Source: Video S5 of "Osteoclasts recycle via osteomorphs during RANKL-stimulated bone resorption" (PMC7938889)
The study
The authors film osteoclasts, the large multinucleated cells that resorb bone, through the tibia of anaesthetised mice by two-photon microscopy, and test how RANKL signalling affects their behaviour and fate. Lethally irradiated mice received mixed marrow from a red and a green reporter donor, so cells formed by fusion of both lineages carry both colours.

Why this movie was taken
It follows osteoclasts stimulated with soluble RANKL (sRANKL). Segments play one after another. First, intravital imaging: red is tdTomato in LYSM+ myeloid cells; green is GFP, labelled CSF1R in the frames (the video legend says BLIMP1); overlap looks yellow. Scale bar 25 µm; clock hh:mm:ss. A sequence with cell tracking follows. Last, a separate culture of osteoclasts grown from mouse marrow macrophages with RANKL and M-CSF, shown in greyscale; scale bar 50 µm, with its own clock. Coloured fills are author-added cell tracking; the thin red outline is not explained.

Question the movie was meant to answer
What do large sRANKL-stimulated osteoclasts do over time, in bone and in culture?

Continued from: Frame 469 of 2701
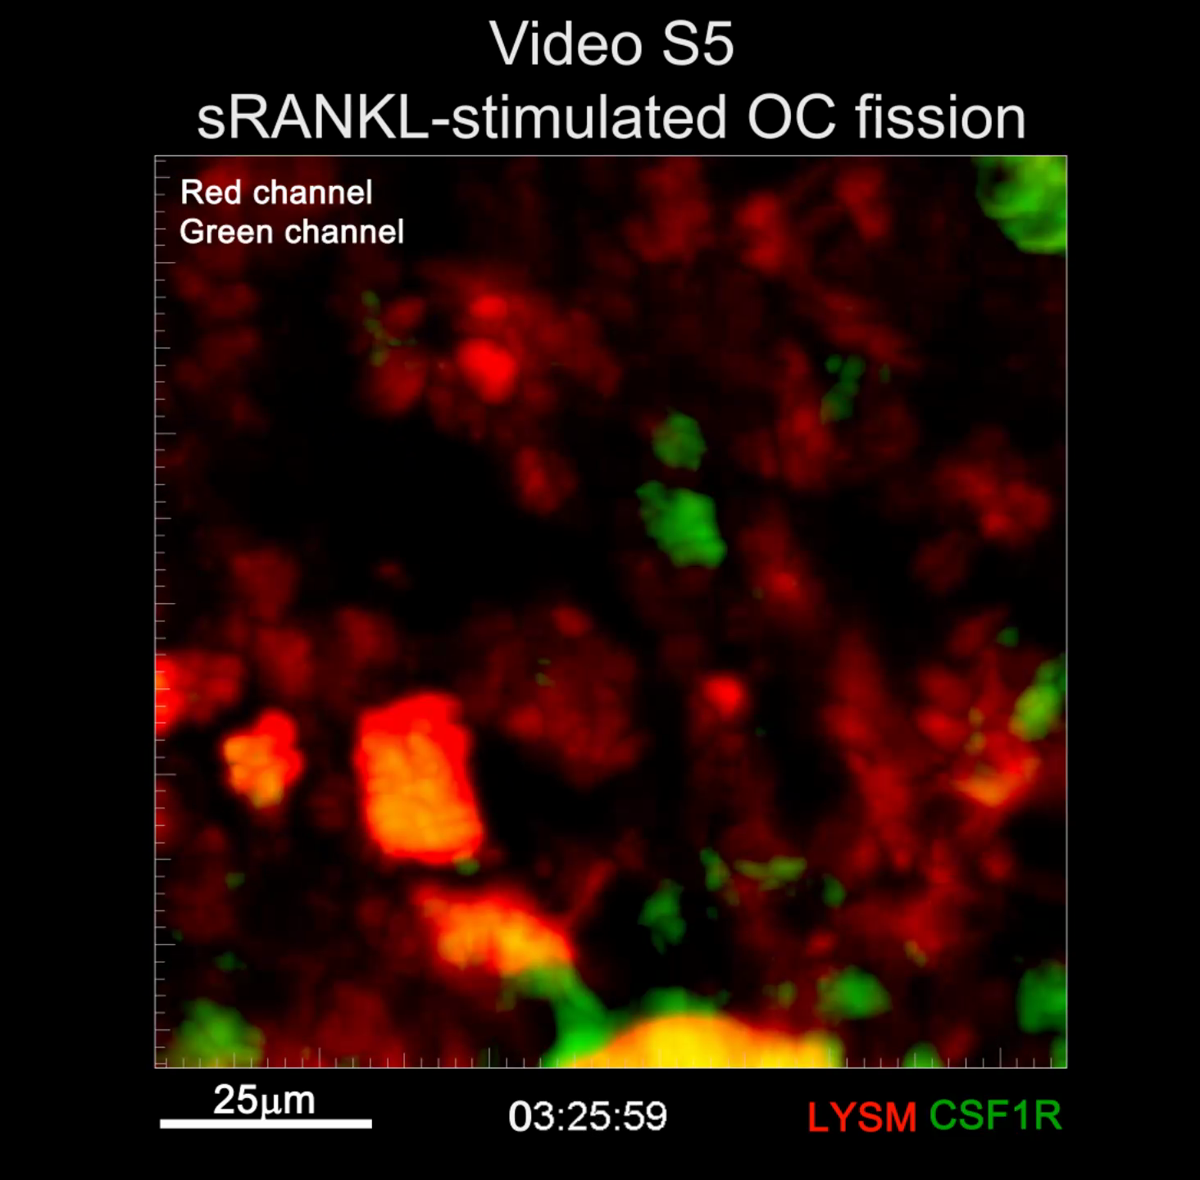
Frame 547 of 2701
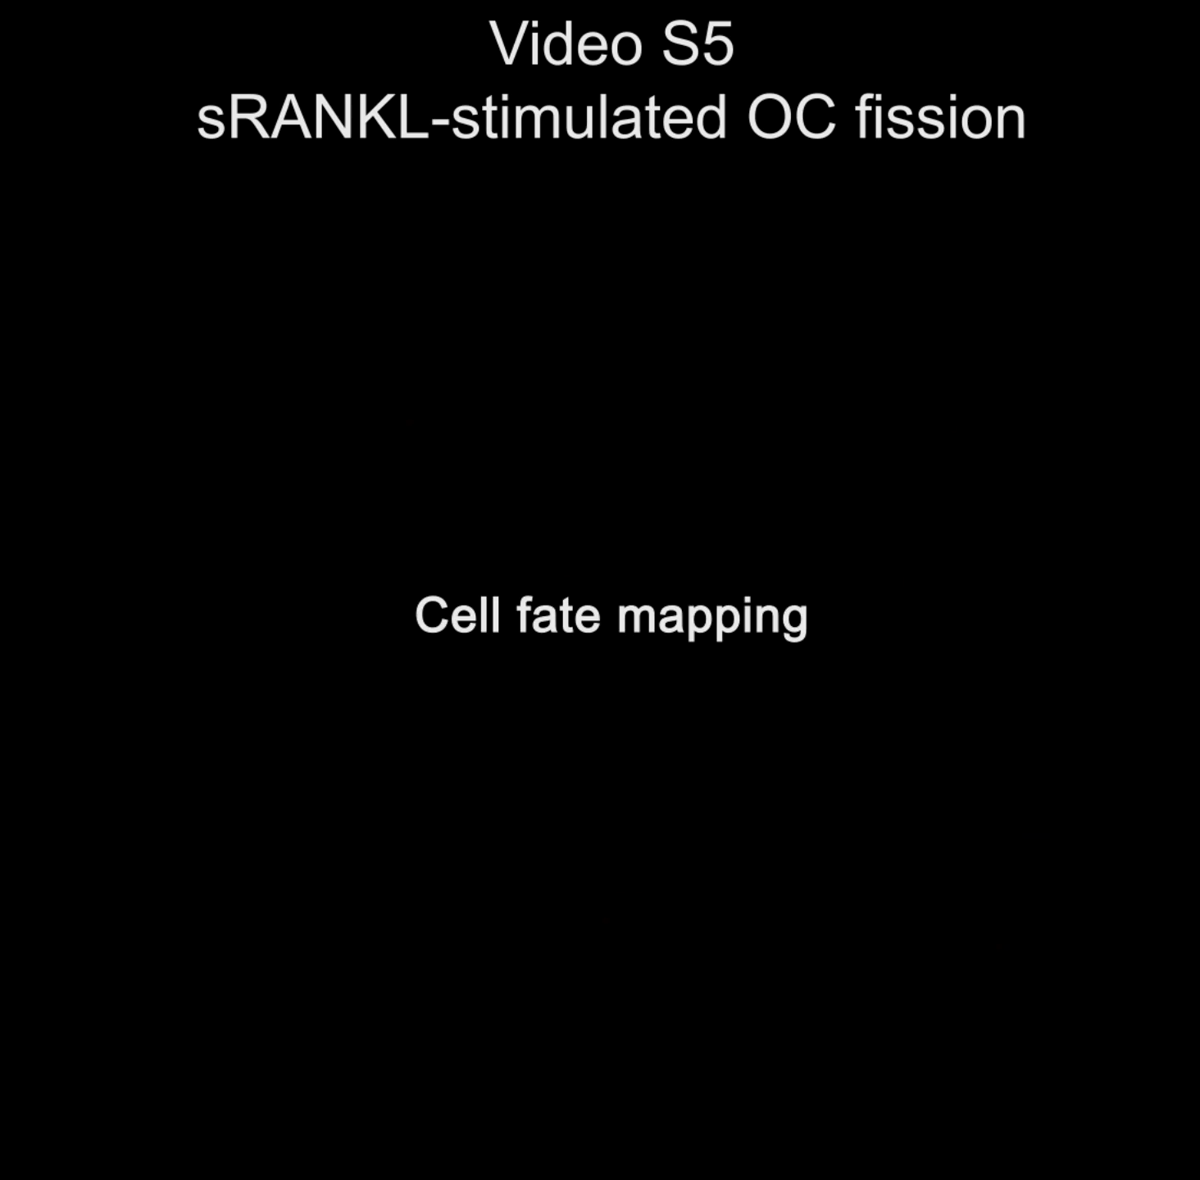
The osteoclasts do nothing new here: the clock holds at 3:25:59 before a title card introduces cell fate mapping. The unchanged shapes therefore say nothing about how long the pieces survive.

The held view helps a little with parentage. The main body, flank body and lower lobe carry a similar mix of tdTomato and GFP, as expected if one cytoplasm was shared out, while the large mass below has relatively two to three times more GFP. The tdTomato-bright patch beyond the flank body shows almost no GFP, but this does not rule out a common parent: at time zero the giant's own arms also showed far less GFP relative to tdTomato than its central body, and the edge mass had largely shrunk or left the field by 3:11, so the patch may be a different cell. The main body's tdTomato-only rim probably reflects weaker GFP detection where the cell is thin, rather than a separate compartment.

Fate mapping should follow each piece back to its parent, but the assignments will be the authors' interpretation, and shared label alone cannot prove descent.

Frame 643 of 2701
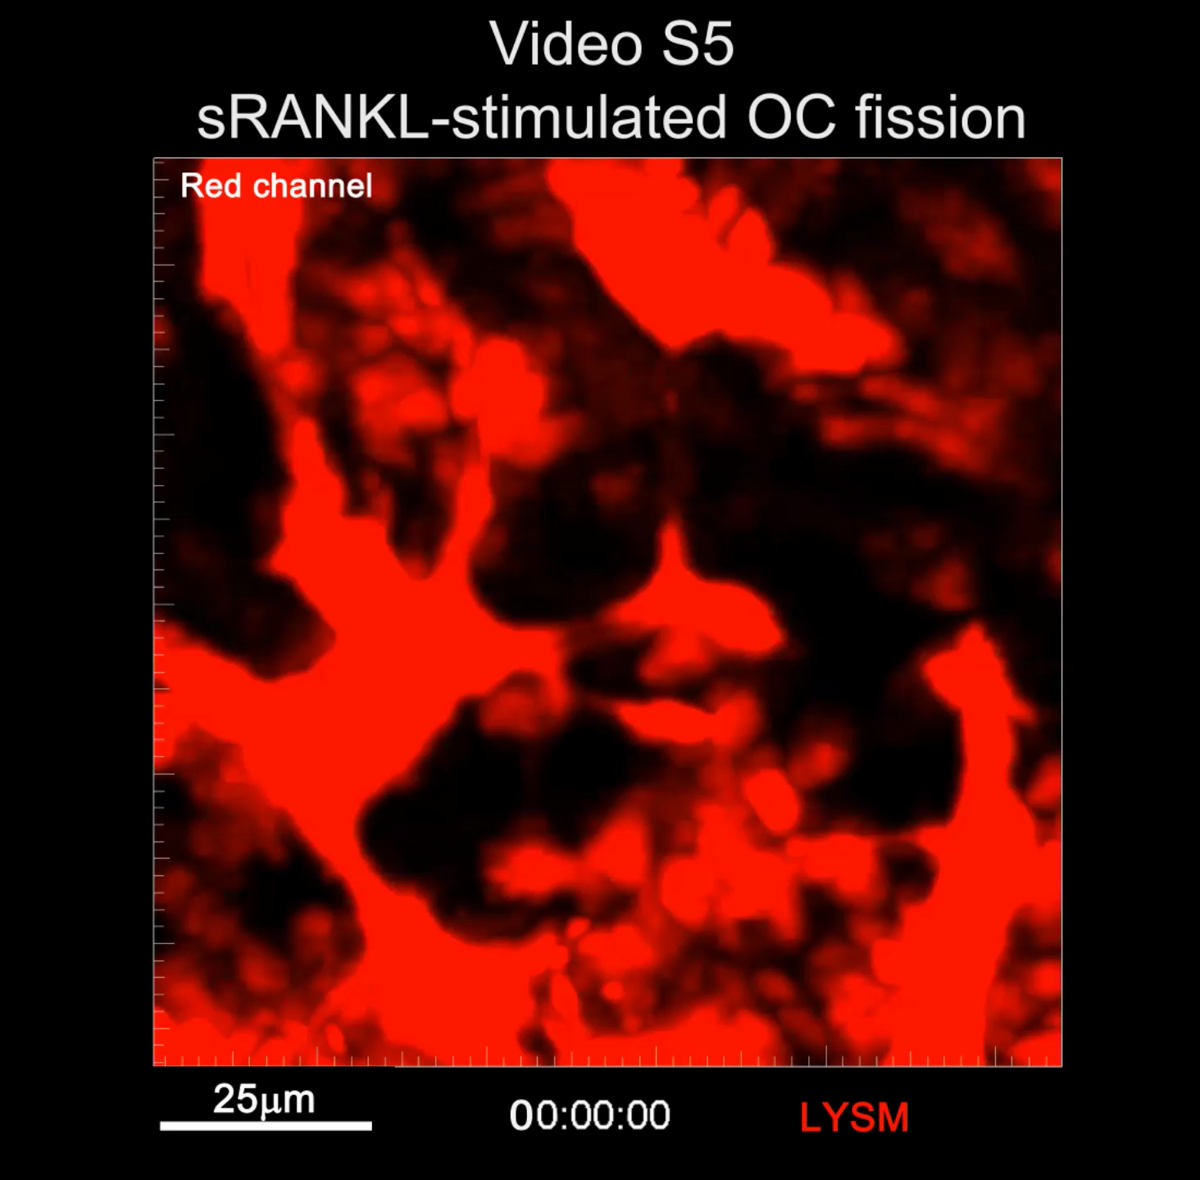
The giant osteoclast is whole again only because the sequence restarts at 0:00:00, in what appears to be the same field. No new event has occurred, and this is the parent against which the later pieces must be judged.

Shown by LYSM-tdTomato alone, its central body runs without a visible break into the spiky upper arm, the arm reaching the field edge and the large lower lobe, through a neck roughly 7 µm wide. The later separations therefore probably began from continuous cytoplasm rather than from neighbours that merely touched. One tapered cell beside the giant also points a very faint strand at the upper osteoclast, perhaps a thin tether.

The signal is saturated, so thin links look thicker and boundaries between overlapping cells could be hidden. Without GFP, tdTomato cannot separate osteoclasts from other myeloid cells or prove shared cytoplasm. No tracking fills have appeared yet, so no daughter can be assigned from this view.

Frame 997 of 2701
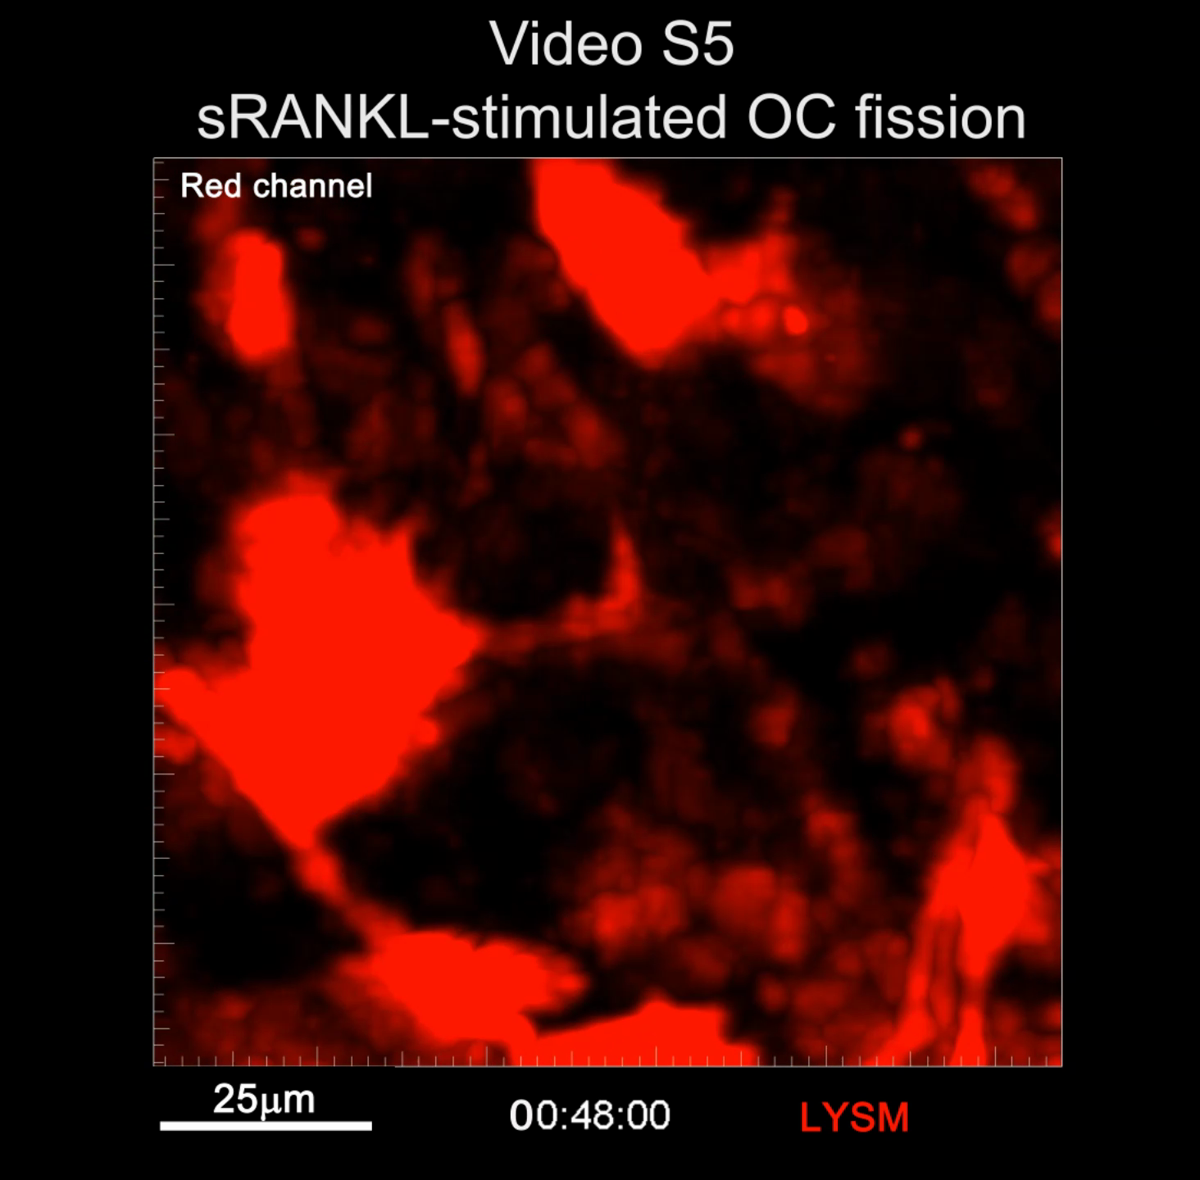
The giant osteoclast draws its cytoplasm into two territories while a thin bridge still links them. This replays the first retraction, now with tracking. At 1 minute the authors outline the central body, arms and lower lobe as one cell, agreeing with the continuous tdTomato seen at the start. The neck stays broad through 23 minutes, but by 36 minutes it is a narrow tether as the upper arms shorten and the body fills out. Probably the two ends pull apart on separate adhesions while cortical actomyosin narrows the neck.

At 46 minutes the authors give the lower lobe its own identity and label "Fission". Yet at 48 minutes a dim strand, thicker near the giant, still spans the gap, so the call marks two distinct bodies rather than proven membrane separation; cytoplasm could still pass. Nuclei are unlabelled, so how they are shared is unknown. Neighbours also dim, so a focal shift may exaggerate the thinning.

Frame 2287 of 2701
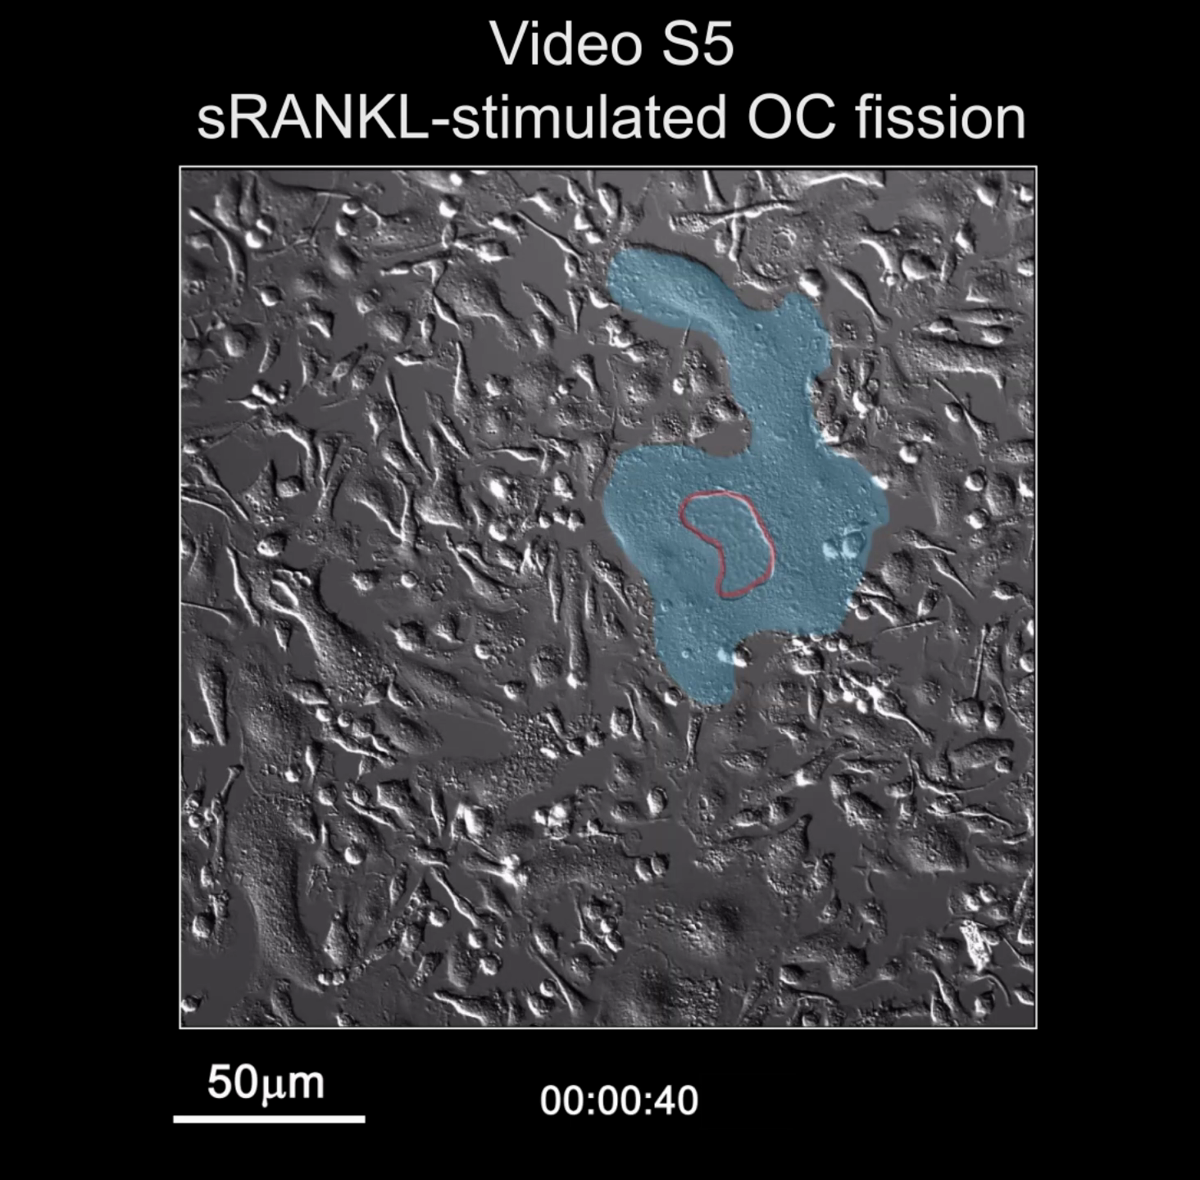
The giant osteoclast's fate map is completed, and the authors read it as repeated fission. They make the arm at the field edge a daughter at 2:12, take a smaller body off that daughter at 2:29, and a small body off the top of the column by 2:44, giving five cells from one parent. At 2:47 the two edge daughters carry a single identity, and at 3:07 they are separate again under "Fission", so the authors probably saw a brief re-fusion; overlap in depth would look alike. Daughters fusing again is known from cultured osteoclasts (PMC3349023).

The setting then changes to culture: marrow macrophages grown with RANKL and M-CSF have formed a giant osteoclast, so fusion and spreading do not need bone, vessels or other tissue. In a first unmarked run to about 1:58, the neck below its upper arm narrows to a thread by 0:59. The thread is still there at 1:28, but shorter, because the lower cell's margin has advanced along it.

The run restarts with tracking, which at 00:00:40 treats it as one cell about 120 µm long, with a neck roughly 17 µm wide. The cell lies flat and thin, probably held by podosomes at its edge. Spindle-shaped and rounded cells around it are probably unfused precursors. The outlined area inside it has a sharp edge, a granular interior and narrows during the run, so a fold or overlapping patch is likelier than bare substrate, but it stays unexplained.

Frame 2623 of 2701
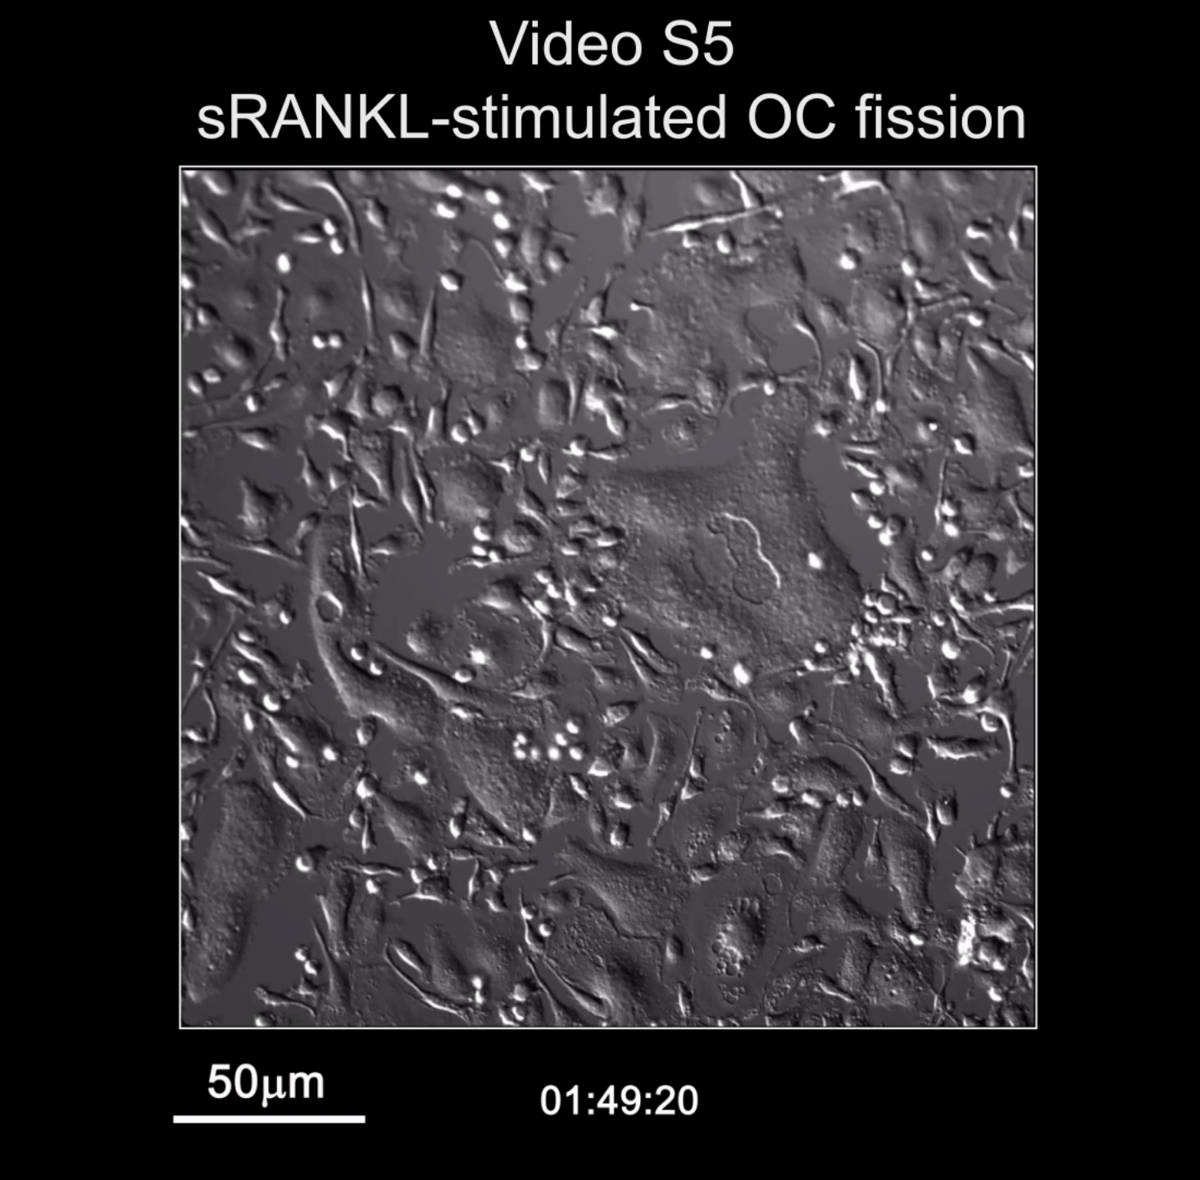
The cultured osteoclast divides its cytoplasm between two spread cells by thinning the neck between its body and upper arm into a long tether, which then shortens rather than visibly snapping. The neck is broad at 8 minutes, about 13 µm wide at 39, only a few micrometres at 52, and a thread by 0:59. At 1:05–1:07 the authors assign a second cell and mark "Fission", yet the taut thread, about 25 µm long at 1:11, still spans the gap at 1:24. By 1:28 it is about 17 µm long, because the lower cell has sent a blunt arm back up along it, and a small rounded cell comes to sit at its foot. By 1:49 only a short taper from the upper cell remains. Its detachment from the lower cell cannot be timed, so the label precedes any proven separation by at least 17 minutes.

The two territories probably crawl apart on their own adhesions and stretch the neck, with actomyosin perhaps helping, as suggested in bone. In other cultures such tubular bridges also lengthen, shorten as the parts approach, or break (PMC3349023).

At 1:49 the lower cell remains broad and flat and the upper one spread, without obvious blebbing, which favours two living cells over apoptosis. Nuclear sharing remains unseen. The outlined feature keeps narrowing but does not close.

